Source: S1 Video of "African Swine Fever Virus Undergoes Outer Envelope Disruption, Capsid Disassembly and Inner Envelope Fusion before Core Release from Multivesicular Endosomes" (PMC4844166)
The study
The authors use fluorescence and electron microscopy, flow cytometry and entry inhibitors to ask how purified extracellular ASFV, a large multilayered DNA virus, gets into cells and is uncoated. Most work is in swine macrophages; some, including this movie, is in monkey kidney cell lines.

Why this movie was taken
It is part of the live imaging of incoming virus and endocytic compartments. COS-1 cells were transfected to transiently express Rab5-gfp (green), a marker of early endocytic vesicles, and infected with ASFV particles labelled with the lipophilic dye DiD (red). Virus was adsorbed at 4°C for 30 min before imaging. Single panel, time-lapse fluorescence on an inverted microscope, taken in the window 10–20 min post-infection. The printed clock runs from 0 to about 3 min 17 s over 20 frames (about 10 s apart). Scale bar 10 µm. Blue arrowheads were added by the authors to point out particles of interest.

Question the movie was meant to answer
Where are the virus particles relative to Rab5-gfp vesicles at this stage, and how do both move over time?

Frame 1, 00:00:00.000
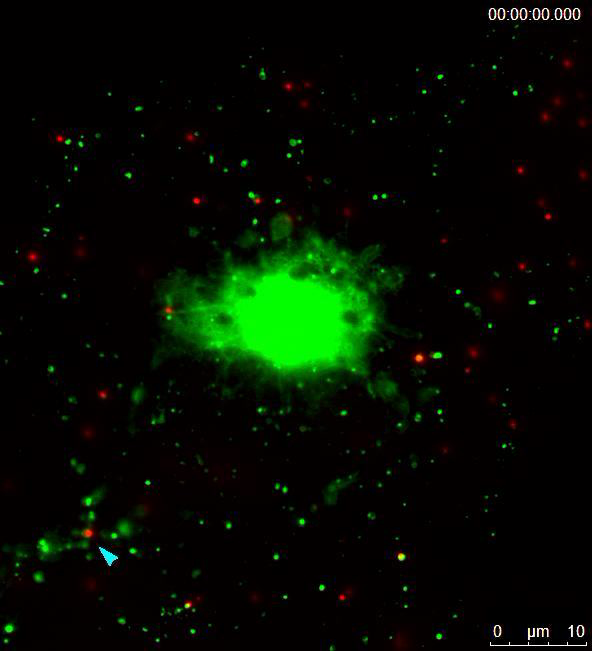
The system is a COS-1 cell beginning to take up ASFV. Rab5 is a small GTPase that cycles between a cytosolic GDP form and a GTP form on early endosomes, where its effectors drive tethering, fusion and maturation. Adsorption at 4°C lets virus bind while blocking endocytosis, so warming starts uptake fairly synchronously. DiD marks viral lipid, presumably mostly the outer envelope, and the movie asks whether these particles meet, enter or travel with Rab5-gfp vesicles.

At 10–20 min post-infection, Rab5-gfp is densest in the thick cell body, where the saturated signal probably combines cytosolic protein and crowded endosomes and would hide any virus there. Many discrete Rab5 vesicles lie far out, probably in the cell's thin, spread periphery. Dark, round gaps beside the cell body are probably vacuoles.

Most virions are still separate from Rab5. Those beyond the vesicle field are probably on glass or unlabelled neighbours. A few coincide with Rab5 signal, suggesting early-endosomal virus, though one frame cannot separate enclosure from overlap. The arrowed virion sits among a peripheral cluster of vesicles and elongated compartments, and a faint Rab5 rim seems to surround it, as expected for virus inside a Rab5-poor endosome; lone virions of similar brightness show no such rim. The rim is near the resolution limit, so its persistence and any shared movement would be the stronger tests.

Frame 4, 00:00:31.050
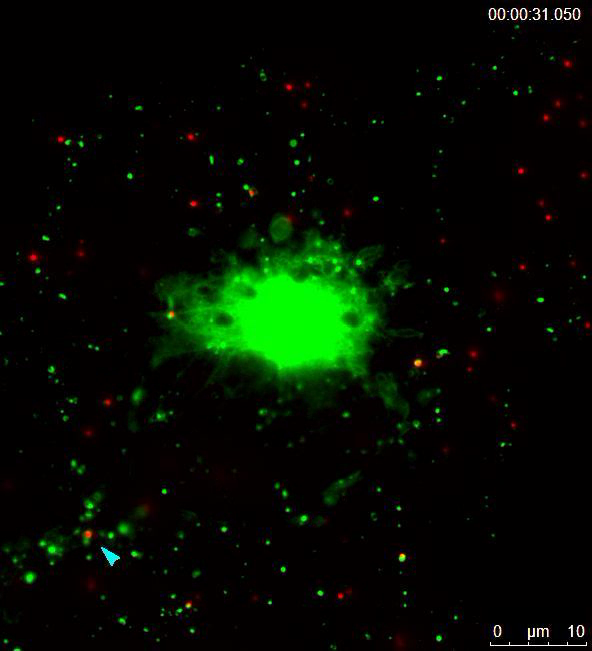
The peripheral Rab5 endosomes are much more mobile than most virions. One vesicle between the arrowed cluster and the cell body barely moves at first, then shifts about 2 µm within roughly 10 s. Such stop-and-go movement probably reflects intermittent motor-driven transport on microtubules.

The arrowed virion stays put while neighbouring endosomes rearrange around it, and a faint Rab5 rim about 0.5 µm across persists around it through all these frames, dimmer over the DiD peak. It is therefore probably held in a compartment carrying little Rab5; a virion at the plasma membrane surrounded by small vesicles is less likely but possible.

Above the cell body, a virion and its adjoining Rab5 vesicle shift together by about 1 µm, better evidence of physical association than overlap alone. The virion at the cell body's edge moves slightly and now overlaps Rab5 more strongly, consistent with early-endosome entry or with a vesicle passing over it. Another virion drifts a similar distance without obvious Rab5, so movement alone does not prove Rab5-endosomal transport. Distant virions hardly move, supporting the idea that they lie outside this cell's endosomal traffic.

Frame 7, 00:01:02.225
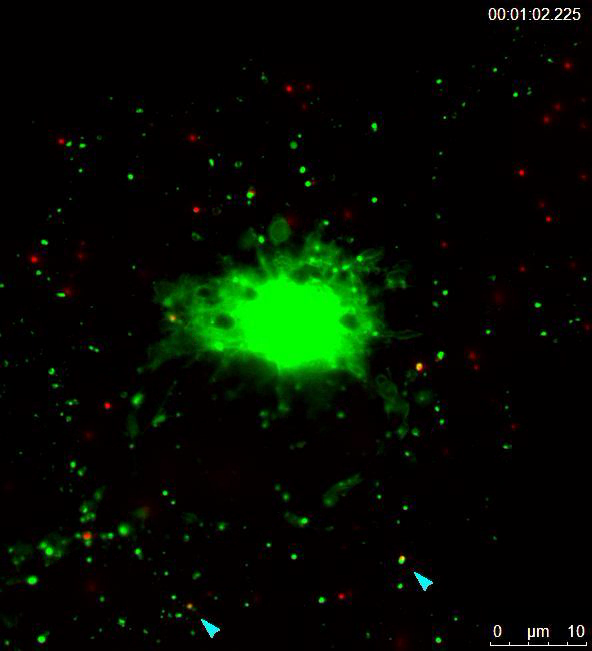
A Rab5 endosome reaches a virion and stays beside it. Above and to the right of the cell body, a faint virion had only dim specks of Rab5 near it. A bright, apparently virus-free endosome, already heading outward, covers about the last 2 µm within 20 s, stretching or trailing a smaller vesicle on the way, and comes to rest against the virion by 0:52. Motor-driven arrival followed by docking is probable. The virion keeps its own signal beside the endosome, so neither fusion nor enclosure is shown.

Other virions are in lasting contact with Rab5 endosomes. The virion to the right of the cell body and the two newly arrowed ones below keep their Rab5 signal through half a minute and barely move beyond the drift shared with distant virions. Chance passage is unlikely to last this long, so early-endosome entry or stable docking is more probable. In the lower-right pair, the Rab5 signal stays to one side, so enclosure is unproven. The virion at the cell body's edge also keeps its overlap.

Above the cell body, the Rab5 vesicle first sits beside its virion, then signal overlaps the other side, so it either changed contact or a second vesicle arrived. A nearby virion creeps about 0.5 µm toward the cell body without obvious Rab5, perhaps at the surface or in a Rab5-poor carrier. Another virion appears beside a vesicle left of the cell within 10 s and stays, having either arrived or come into focus.

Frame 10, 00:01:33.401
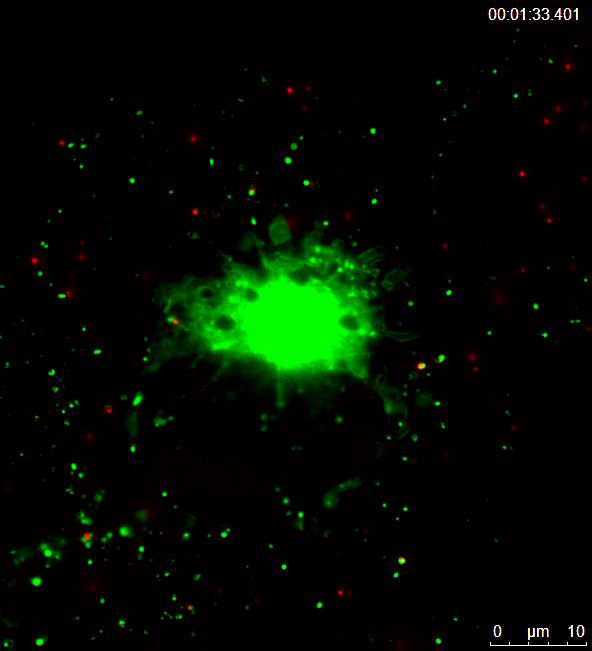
The Rab5-virion contacts last even as the endosomes around them keep moving, so stable docking or early-endosome entry still fits best. The newly arrowed virion above the cell body keeps a Rab5 vesicle against the side facing the cell for the whole interval. This is persistent apposition, but not proof of enclosure.

The lower-right virion now overlaps its Rab5 signal more completely, as expected if it lies inside the endosome, although rotation of a docked pair would look the same. At the cell body's edge the reverse happens: the virion and a Rab5 spot now sit side by side, so the lasting overlap noted earlier was looser than it seemed.

Two virus-free Rab5 vesicles above the cell body each travel about 2 µm outward, one of them elongating on the way and covering most of the distance in the last 10 s. Kinesin-driven transport is probable. The virus-associated vesicles nearby hardly move, perhaps because they are tethered.

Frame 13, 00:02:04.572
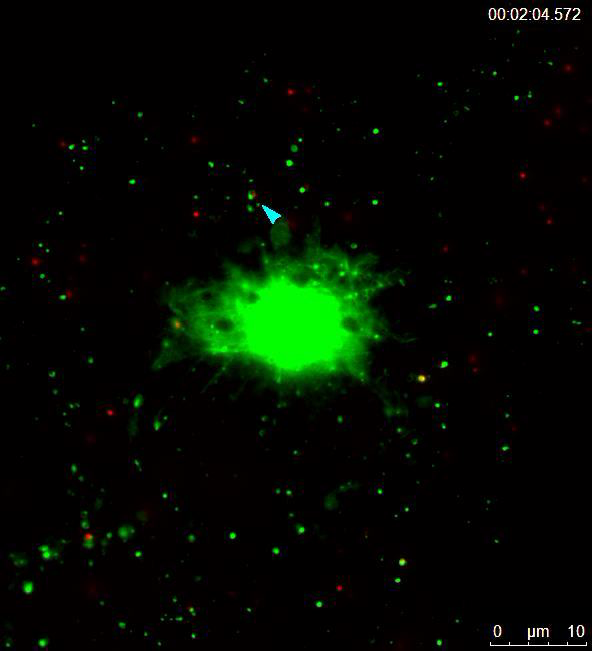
The virion to the right of the cell body is now moving together with its Rab5 endosome, the shared movement that overlap alone could not show. The pair had been nearly still, but over 30 s it travels about 1 µm along the cell's flank in successive steps, well beyond the general drift, while its DiD and Rab5 signals merge more completely. Virus carried inside an early endosome is the most likely explanation. A firmly docked pair is still possible, and a neighbouring vesicle shifts about 0.6 µm the same way, so local cytoplasmic movement may contribute. Tethering therefore does not hold for every virus-associated endosome.

The virion that a Rab5 endosome reached earlier also moves with it: the pair steps about 0.8 µm toward the cell body, mostly in the last 10 s, with the virion slightly behind. This argues for a physical link, though the signals still lie side by side.

Above the cell body, the arrowed virion hardly moves. Its Rab5 signal shifts from the cell-facing side toward its flank and becomes elongated or double, while a virus-free endosome moves outward about 1.5 µm and stops nearby. Rab5 effectors can tether endosomes before fusion, but no fusion is visible.

At the cell body's edge, the virion blends with Rab5 again, so that contact fluctuates. The lower-right virion keeps its overlap.

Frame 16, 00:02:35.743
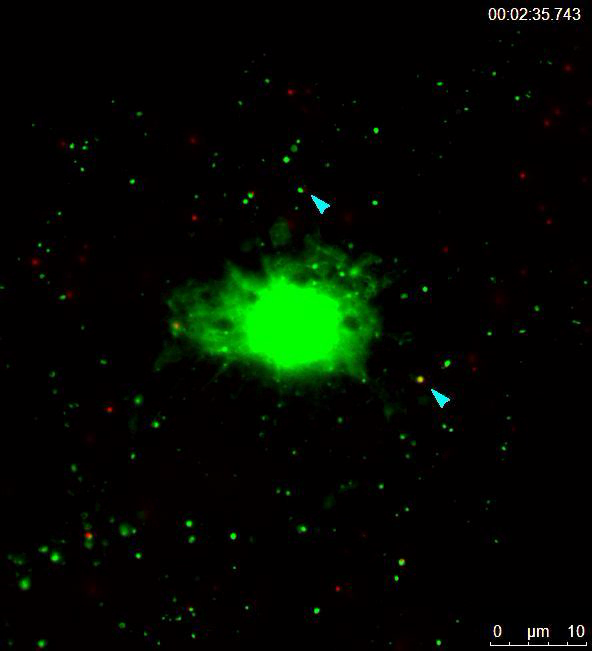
The virion to the right of the cell body remains with its Rab5 endosome but has stopped travelling, so its transport is intermittent. DiD and Rab5 keep merging while the neighbouring vesicle drifts about 0.4 µm away, showing the two are not rigidly coupled.

Elsewhere on the same flank, roughly 8 µm from the pair, two apparently virus-free endosomes run toward the cell body: one covers almost 3 µm over the last 20 s, while the other waits, then jumps about 2.5 µm within 10 s. Dynein on microtubules is the probable driver. The virus-associated endosome does not join them, perhaps because its motors are not engaged or it is tethered.

Above the cell body, the earlier arrowed virion stays put. A second Rab5 vesicle moves in, touches the virion's own vesicle, then separates from it, so this looks like transient contact without fusion. The newly arrowed virion is the one that a Rab5 endosome reached earlier and then moved with. It is dim but keeps that endosome at its side more than a minute and a half later, so the link is stable, though again apposition rather than proven enclosure. The lower-right overlap persists.

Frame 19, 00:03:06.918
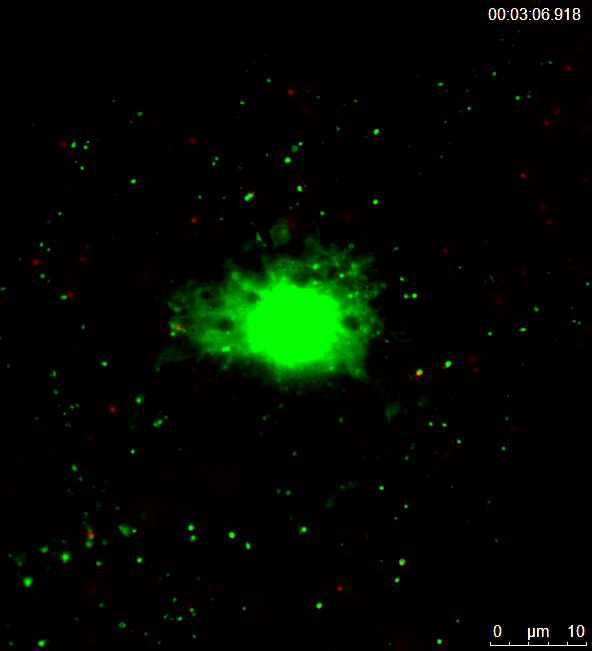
The virion to the right of the cell body moves again with its Rab5 endosome, but in the opposite direction: over 20 s the pair retraces about 0.9 µm of its earlier path along the cell's flank, then turns once more and slips about 0.3 µm the other way. The neighbouring vesicle stays put, which weakens local cytoplasmic movement as the cause. A run, a pause and a reversal are typical of cargo carrying both dynein and kinesin (PMC10662051), so bidirectional motor transport of this endosome is probable, although the motors are not seen. At the end, DiD and Rab5 lie partly side by side. The virus may occupy one part of an endosome with patchy Rab5, or a docked pair may have turned; movement between channel exposures could add to the offset. Full enclosure therefore remains unproven.

Above the cell body, the Rab5 vesicle that had separated from the virion's own returns within 10 s and stays pressed against it. This corrects my reading of a merely passing contact: repeated, now lasting apposition suggests tethering, possibly preceding fusion. Virus-free endosomes right of the cell body approach and part repeatedly without obvious fusion. The lower-right overlap persists.

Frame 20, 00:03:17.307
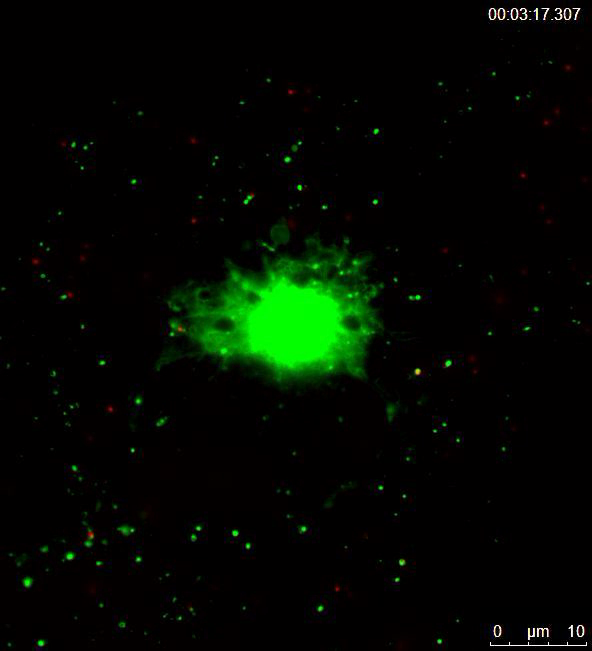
The virion to the right of the cell body is still associated with its Rab5 endosome, and their signals merge again after lying partly side by side. The pair barely moves, so this looks like an internal rearrangement or rotation, or less offset between channel exposures, rather than separation. Their long, shared travel, out and part of the way back, favours early-endosomal virus, although enclosure remains unproven.

Above the cell body, the two Rab5 vesicles resolve as separate but touching bodies, with the virion at the outer end. Tethering is still plausible, but fusion had not happened. At the cell body's edge, the virion's contact loosens again as it shifts about 0.3 µm farther in. Since the start it has crept about 1.7 µm into the cell body's margin, through changing Rab5 contacts, so it is probably being carried inward, whether by an endosome or by flow at the surface. The lower-right overlap persists.

Virus-free endosomes keep making short moves of about 0.3–0.8 µm, while most virions stay nearly still and without obvious Rab5. Early-endosomal association thus involves only a minority here; the others may be at the surface, outside this cell or in Rab5-poor compartments. DiD has dimmed on distant virions too, so its loss points to bleaching or defocus; uncoating cannot be judged from these two markers.

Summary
The COS-1 cell begins taking up bound ASFV once warming allows endocytosis. Rab5-GTP on early endosomes recruits the effectors that tether and fuse them, and motors probably account for their stop-and-go runs. From 0:00, most DiD-labelled virions lack obvious Rab5, while a few touch or overlap peripheral endosomes; the first arrowed one lies within a faint Rab5 rim. By 0:52, a mobile Rab5 endosome has run outward to a virion above and right of the cell body and stops against it. The two then stay together and step about 0.8 µm toward the cell body by 2:04. The lower-right pair stays nearly fixed, its overlap loosening to one side and then growing fuller by 1:33.

Between 1:33 and 2:04, the virion to the right of the cell body travels about 1 µm with its Rab5 endosome. It pauses by 2:36, then reverses and retraces most of that path by 2:57, still associated at 3:17. Some virus-free endosomes cover 2–3 µm in 10–20 s, but many hardly move. Above the cell body, a second endosome touches the virion's own, leaves, then returns by 2:46 and stays, without visible fusion.

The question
The movie answers this partly. It clearly shows that a minority of virions associate with Rab5 vesicles, by overlap or lasting side contact, while most stay apart and move little. The arrowed virions show the association. The strongest case is the pair right of the cell body, which moves together out and back, making early-endosomal virus likely; the pair formed at 0:52 shows contact being made and then shared movement. Many other Rab5 vesicles move independently.

The movie does not prove enclosure: resolution is limited, some signals remain side by side, and the channels may be exposed at slightly different times. It shows neither the entry step nor uncoating; DiD fades on distant virions too, as bleaching or defocus would cause. One cell cannot give frequencies.

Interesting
1. A Rab5 endosome appears to come to a virion, rather than Rab5 building up around it. The virion may already be in a Rab5-poor carrier that tethers to the endosome before fusing, or still be at the surface. Confidence is good for the docking, low for its meaning. Use a surface-accessibility label, faster imaging and correlative electron microscopy. Virus did not visibly slow endosomes: steps of tracked virus-associated ones fall in or above the usual virus-free range.

2. Two virions without obvious Rab5 creep about 1.5 µm or more after allowing for drift: one above-left of the cell body and one below, moving roughly toward it. The virion at the cell body's edge, in changing contact with Rab5, also creeps about 1.7 µm inward. The movement is fairly clear; its cause is not. They may ride surface actin flow or a Rab5-poor carrier. Use membrane and actin markers, and actin inhibitors.

3. Large Rab5 compartments, including a rounded, rim-labelled one above the cell body, suggest macropinosomes or endosomes enlarged by Rab5 expression. Several elongated ones lose about half their signal between 1:33 and 2:04 and most of it by 2:36, while many small vesicles stay bright, so Rab5 loss or remodelling is possible, as are defocus and bleaching. Confidence is low. Test with fluid-phase dextran, Rab7, z-stacks, uninfected controls and endogenous Rab5.

